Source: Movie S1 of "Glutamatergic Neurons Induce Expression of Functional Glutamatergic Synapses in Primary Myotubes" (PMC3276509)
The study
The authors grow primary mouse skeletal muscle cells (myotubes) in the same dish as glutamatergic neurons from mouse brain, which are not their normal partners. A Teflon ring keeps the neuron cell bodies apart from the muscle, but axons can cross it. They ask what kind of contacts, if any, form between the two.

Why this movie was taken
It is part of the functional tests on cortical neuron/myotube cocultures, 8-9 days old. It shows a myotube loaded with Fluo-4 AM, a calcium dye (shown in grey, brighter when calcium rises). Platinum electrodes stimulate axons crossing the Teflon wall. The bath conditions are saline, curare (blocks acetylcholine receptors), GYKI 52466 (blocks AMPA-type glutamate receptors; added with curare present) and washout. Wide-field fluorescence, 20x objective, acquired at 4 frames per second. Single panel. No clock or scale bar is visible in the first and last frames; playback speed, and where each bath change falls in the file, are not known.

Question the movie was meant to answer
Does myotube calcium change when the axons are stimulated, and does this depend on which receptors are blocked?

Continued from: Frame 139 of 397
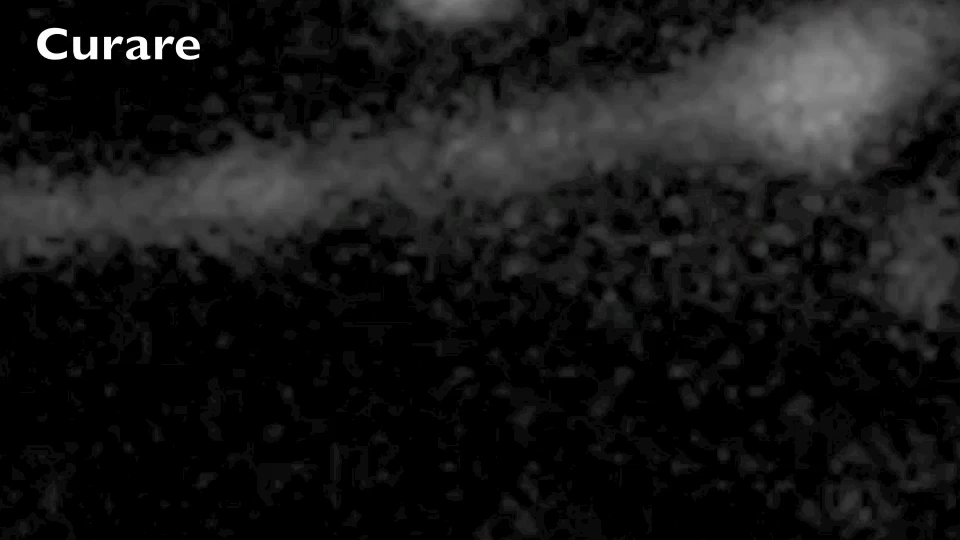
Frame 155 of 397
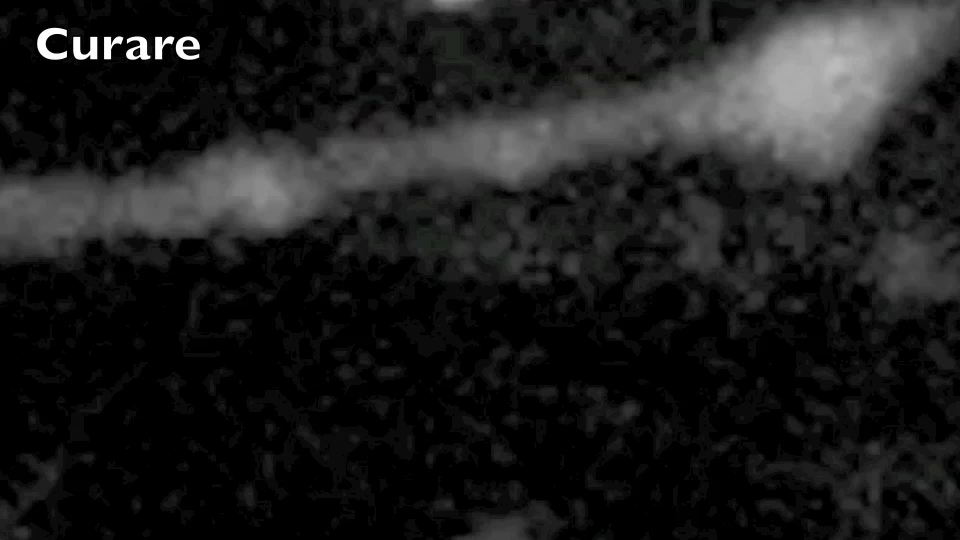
The myotube appears to fire under the full curare caption, but the event is the saline transient shown again. Fluo-4 jumps along the shaft and both thickenings together, then loses much of that gain by the next image. Every image matches its saline counterpart down to the random background grain. An action potential releasing sarcoplasmic reticulum calcium, followed by probable SERCA uptake, still fits that one event.

The caption presents a myotube that keeps responding when nicotinic receptors are blocked, as expected if glutamate rather than acetylcholine were the trigger. The images cannot support this independently, since the same footage carries both labels and could have been taken in only one bath. Curare would in any case spare direct electrical excitation of the muscle and spontaneous firing, so GYKI 52466 is the deciding test.

The compact thickening and the edge patch afterwards are likewise the earlier images and do not confirm a twitch. The equal peak also cannot show that curare left the response undiminished.

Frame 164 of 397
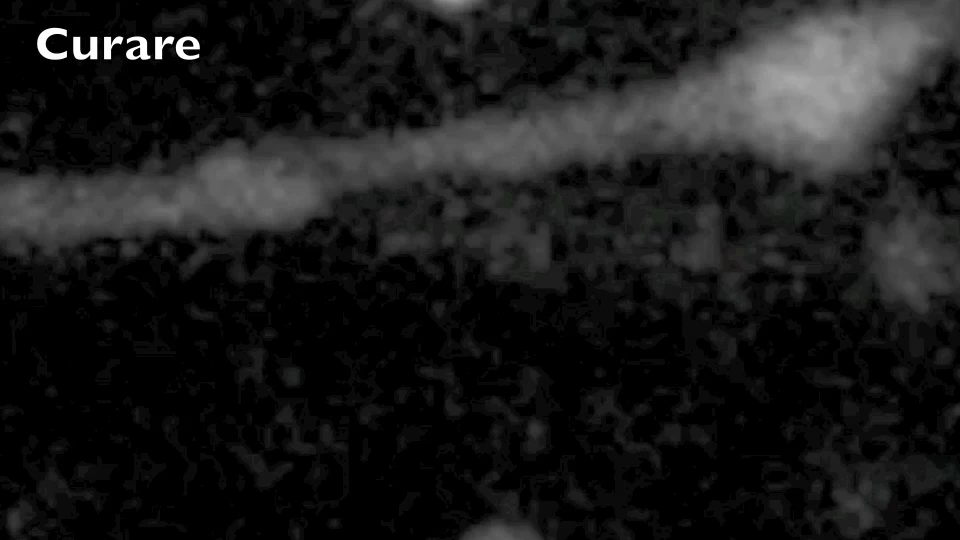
The myotube's slow calcium clearance is replayed under the curare caption, with no new transient. Fluo-4 falls modestly along the shaft and both thickened regions over two successive images that are those of the saline tail. SERCA uptake into the sarcoplasmic reticulum, slowed by calcium coming off buffers and dye, remains the likely cause. The neighbouring patch holds its signal, but this is the same comparison as before and adds no weight against bleaching.

The small shaft thickening loses its compact bright core and spreads along the shaft. That would fit relaxation after a twitch, which curare should not prevent once the muscle has been excited, although a focus change could also do it.

Clearance lies downstream of the receptors, so even an independently recorded normal tail would say little about the trigger. As replayed footage, it cannot show that clearance was unchanged in curare.

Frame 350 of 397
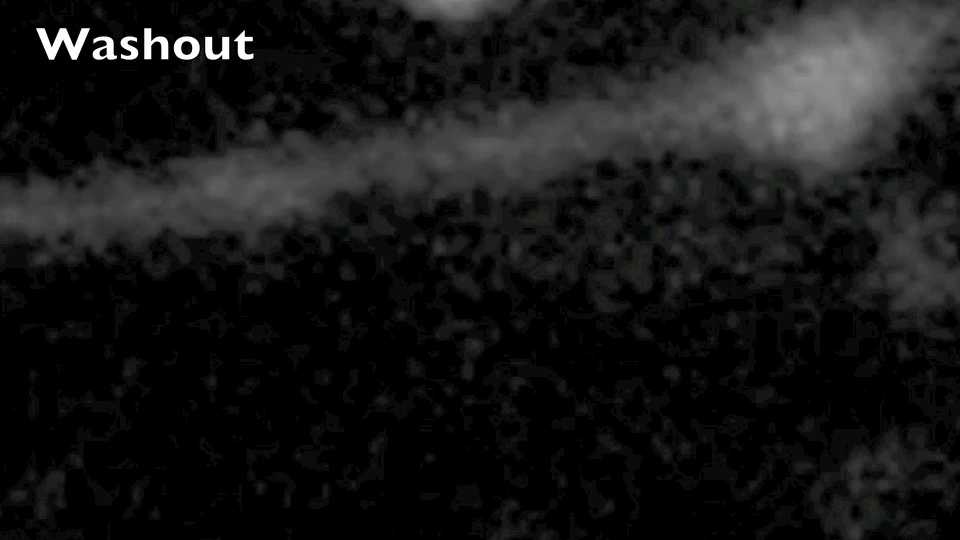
The myotube is shown firing twice more under curare, then silent under an AMPA-receptor antagonist, then firing once and resting under washout. This is the response pattern expected if glutamate drives it. Both curare transients and the washout transient are the saline event replayed, with the same background grain, and the rest seen now is again the pre-stimulus image. None is an independent response.

The silent section uses new images, but only four, about 1 s of recording if consecutive, shown repeatedly. No transient occurs in them, and no stimulus is marked, so a blocked response cannot be told from an interval without stimulation. Fluo-4 is not at the dim rest level either: within each pass it declines from about 20% to 9% of the transient's rise above rest, then jumps back up where the loop joins. That looks more like the slow tail of a transient than a resting cell, although a raised baseline or focus change could also do it.

GYKI 52466 blocks AMPA receptors and should leave direct electrical excitation of the muscle intact. Sustained silence during marked stimuli would therefore favour glutamatergic drive. This section is compatible with that but too short to establish it.

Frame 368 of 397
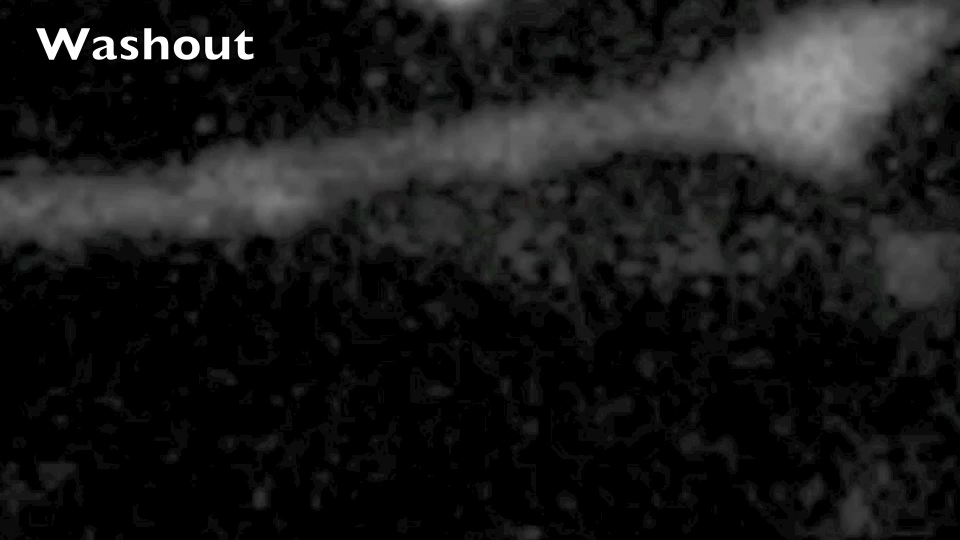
The myotube appears to fire again under the washout caption, but the rise and peak are the saline event replayed. Fluo-4 leaps from rest along the shaft and both thickenings together and loses most of that gain by the next image, again as expected of an action potential releasing sarcoplasmic reticulum calcium and SERCA uptake. Recovery of excitability after the drugs cannot be judged from this footage.

The tail then departs from earlier cycles. One new image shows the falling cell, with the small thickening compact, and the next two distinct images are those already shown under the AMPA-receptor antagonist caption. There they stood for silence; here they stand for slow clearance after a transient. Their gradually falling Fluo-4, still above rest, suits a clearing cell well, so they were probably recorded during a tail, but the movie cannot say in which bath.

The silent section therefore no longer stands as independent evidence that GYKI 52466 abolished the response. AMPA-receptor block remains a reasonable hypothesis, with direct excitation and spontaneous firing still open. The neighbouring patches do not flash.

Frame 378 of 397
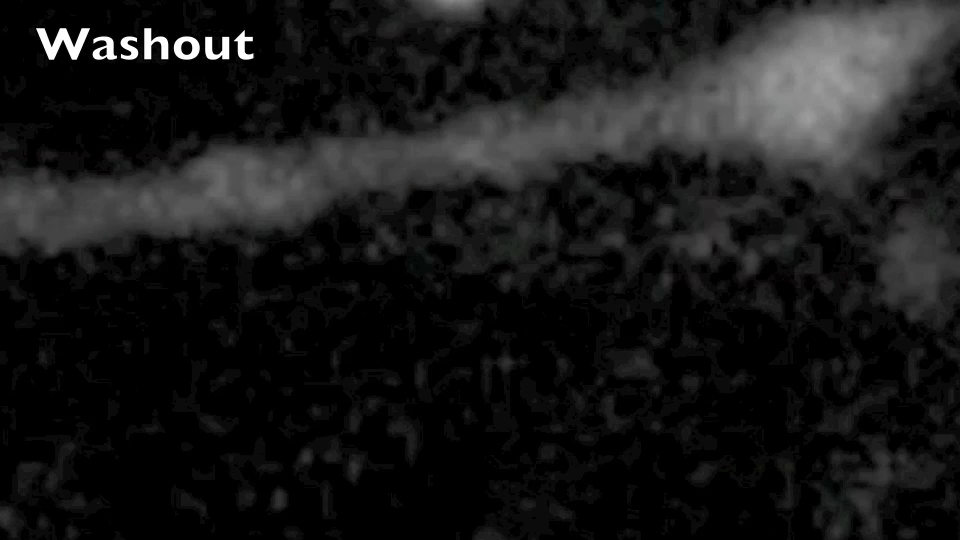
The myotube is shown slowly clearing calcium under the washout caption and does not fire again here. Fluo-4 falls only slightly along the shaft and both thickened regions over two successive images, with no local hot spot left behind and the level still a little above rest. SERCA returning calcium to the sarcoplasmic reticulum probably drives this slow phase, prolonged by calcium coming off buffers and dye.

Both images were shown earlier under the AMPA-receptor antagonist caption. Placed after a transient, the antagonist images form one smooth decline, which supports reading them as an ordinary clearance tail. A stretch this short between two responses would show no transient whether or not AMPA receptors were blocked.

The small shaft thickening loses its bright core and spreads as calcium falls. Relaxation after a twitch would fit, but so would a slight focus change. Normal clearance in washout cannot be claimed, since the bath in which these images were taken is uncertain, and it would say nothing about the trigger.

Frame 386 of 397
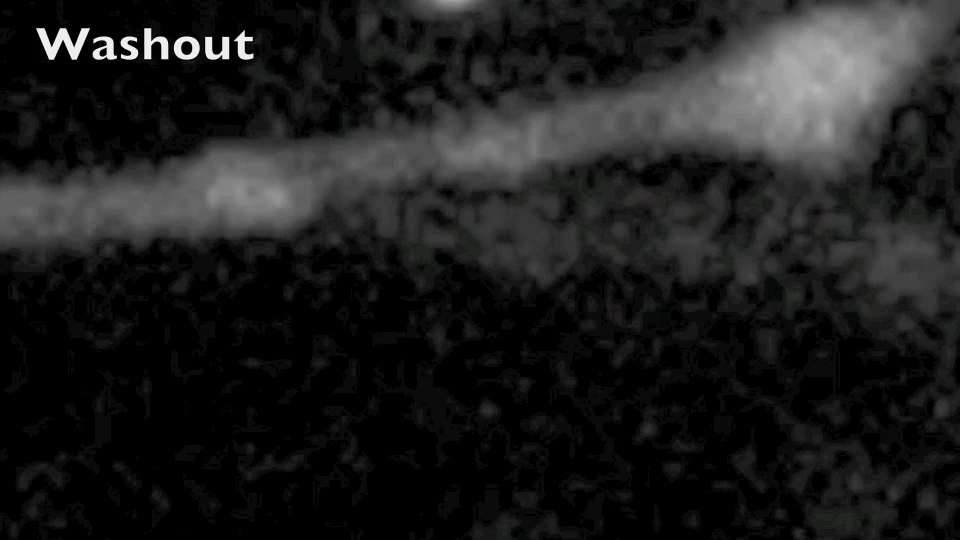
The myotube fires a genuinely new cell-wide calcium transient, the first one since the saline event whose images have not been shown before. Fluo-4 about doubles along the shaft and both thickenings in one image, then loses roughly three quarters of that rise by the next. Peak brightness is close to that of the first event, and again no front is resolved, so an action potential triggering sarcoplasmic reticulum release, then probable SERCA uptake, fits a second time. The patch beside the large swelling does not flash.

The small thickening becomes compact and bright as calcium falls, just as it did after the first event. The edge patches that shifted then stay in place now, so a field shift explains the compaction less well. A local twitch lagging the calcium rise is more likely, although slower calcium clearance at clustered nuclei could look similar.

This response shows that the myotube can fire on at least two occasions. If the washout caption is right, it also argues against run-down after the drugs. It does not show that GYKI 52466 had silenced the cell, and direct or spontaneous excitation remain possible.

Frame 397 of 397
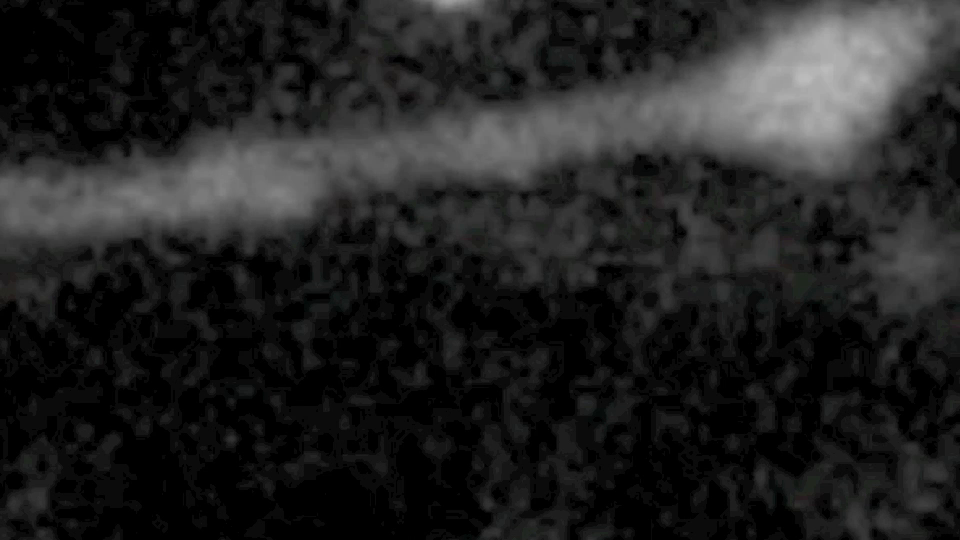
The myotube continues clearing calcium after its new transient and does not clearly fire again before the movie ends. Fluo-4 first dims in one step along the shaft and both thickenings, as the compact core of the small one fades. SERCA uptake, perhaps with relaxation after a twitch, would fit.

The signal then rises by about a fifth and holds. The rise has nearly the same proportion in the shaft and the swelling, the unresponsive neighbouring patches brighten too, and the background grain lifts. A shared focus, illumination or display change explains this better than calcium release, which in both real transients left the neighbours unchanged.

The movie thus holds two independent responses: one shown under saline, curare and washout captions alike, and one under washout only. The silence shown under the AMPA-receptor antagonist comes from four images that also serve as a washout tail. The intended reading, glutamate from cortical axons acting through AMPA receptors, is plausible but not independently shown by these images.

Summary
This multinucleate myotube produces rapid, full-length calcium transients, probably because a muscle action potential triggers release from the sarcoplasmic reticulum. SERCA then probably clears it: 70–80% of the rise is lost by the next image, followed by a slow tail. Times are frame numbers, because playback speed is unknown.

The movie shows eleven transients, starting at frames 7, 36, 65, 94 (saline), 120 (just before the curare caption), 149, 178, 207 (curare), 324, 352 and 380 (washout). Only two are independent. The first ten share one set of images down to the random background grain; only the event at 380 is new. The sudden drops to rest in the saline and curare cycles are joins back to the pre-stimulus image, so full recovery to rest is never filmed. The section captioned AMPAR antagonist (about 222–321) consists almost entirely of four images, repeated, without a transient. Those images reappear under the washout caption at 360–379 as the tail after a transient. The spacing of the transients reflects editing, not a stimulus rate.

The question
As captioned, myotube calcium rises in saline and under curare, is silent with the AMPA-receptor antagonist and recovers on washout. That pattern would mean that nicotinic receptors are not required and AMPA receptors are, and it would argue against direct muscle excitation and run-down.

The images themselves do not establish this. The curare responses are the saline response replayed. The silent section is about 1 s of recording if its images are consecutive, no stimulus is marked, and the same images fit between two washout transients. The movie therefore works as an illustration; the drug effect needs the unedited recordings with stimulus marks. In the same paper's Movie S2, another myotube twitches in saline, curare and washout sections but not in a separately filmed antagonist section. Its curare and washout twitches also appear to replay the saline clip, and its view changes for the antagonist. Even a real GYKI 52466 effect could act on neurons rather than on the myotube.

The hypothesis has support elsewhere: in rat muscle reinnervated by glutamatergic spinal-projecting axons, transmission becomes insensitive to nicotinic antagonists and sensitive to AMPA blockers, and AMPA receptors cluster with acetylcholine receptors (PMC6770210).

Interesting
1. The two independent transients reach nearly the same peak along the whole cell, with no local rise seen alone. Input may simply reach the threshold for a muscle action potential. Low to moderate confidence with two events. Test with tetrodotoxin, graded GYKI doses and intracellular recording.

2. The small shaft thickening becomes compact as calcium falls after both independent transients, while the edge patches shift only after the first. A local twitch lagging calcium is therefore more likely than a field shift. Moderate to low confidence, since focus or slow clearance near nuclei could mimic it. Test with blebbistatin or N-benzyl-p-toluenesulfonamide and a calcium-independent membrane marker.

3. During the captioned silence, Fluo-4 stays above rest and falls from about 20% to 9% of the transient's rise in each pass before jumping back at the loop. This looks like the tail of a transient rather than a resting, blocked cell. Moderate confidence in the pattern, low in its cause; a raised baseline or focus change is possible. Test with the raw recording, ratiometric Fura-2 and marked stimuli throughout GYKI.

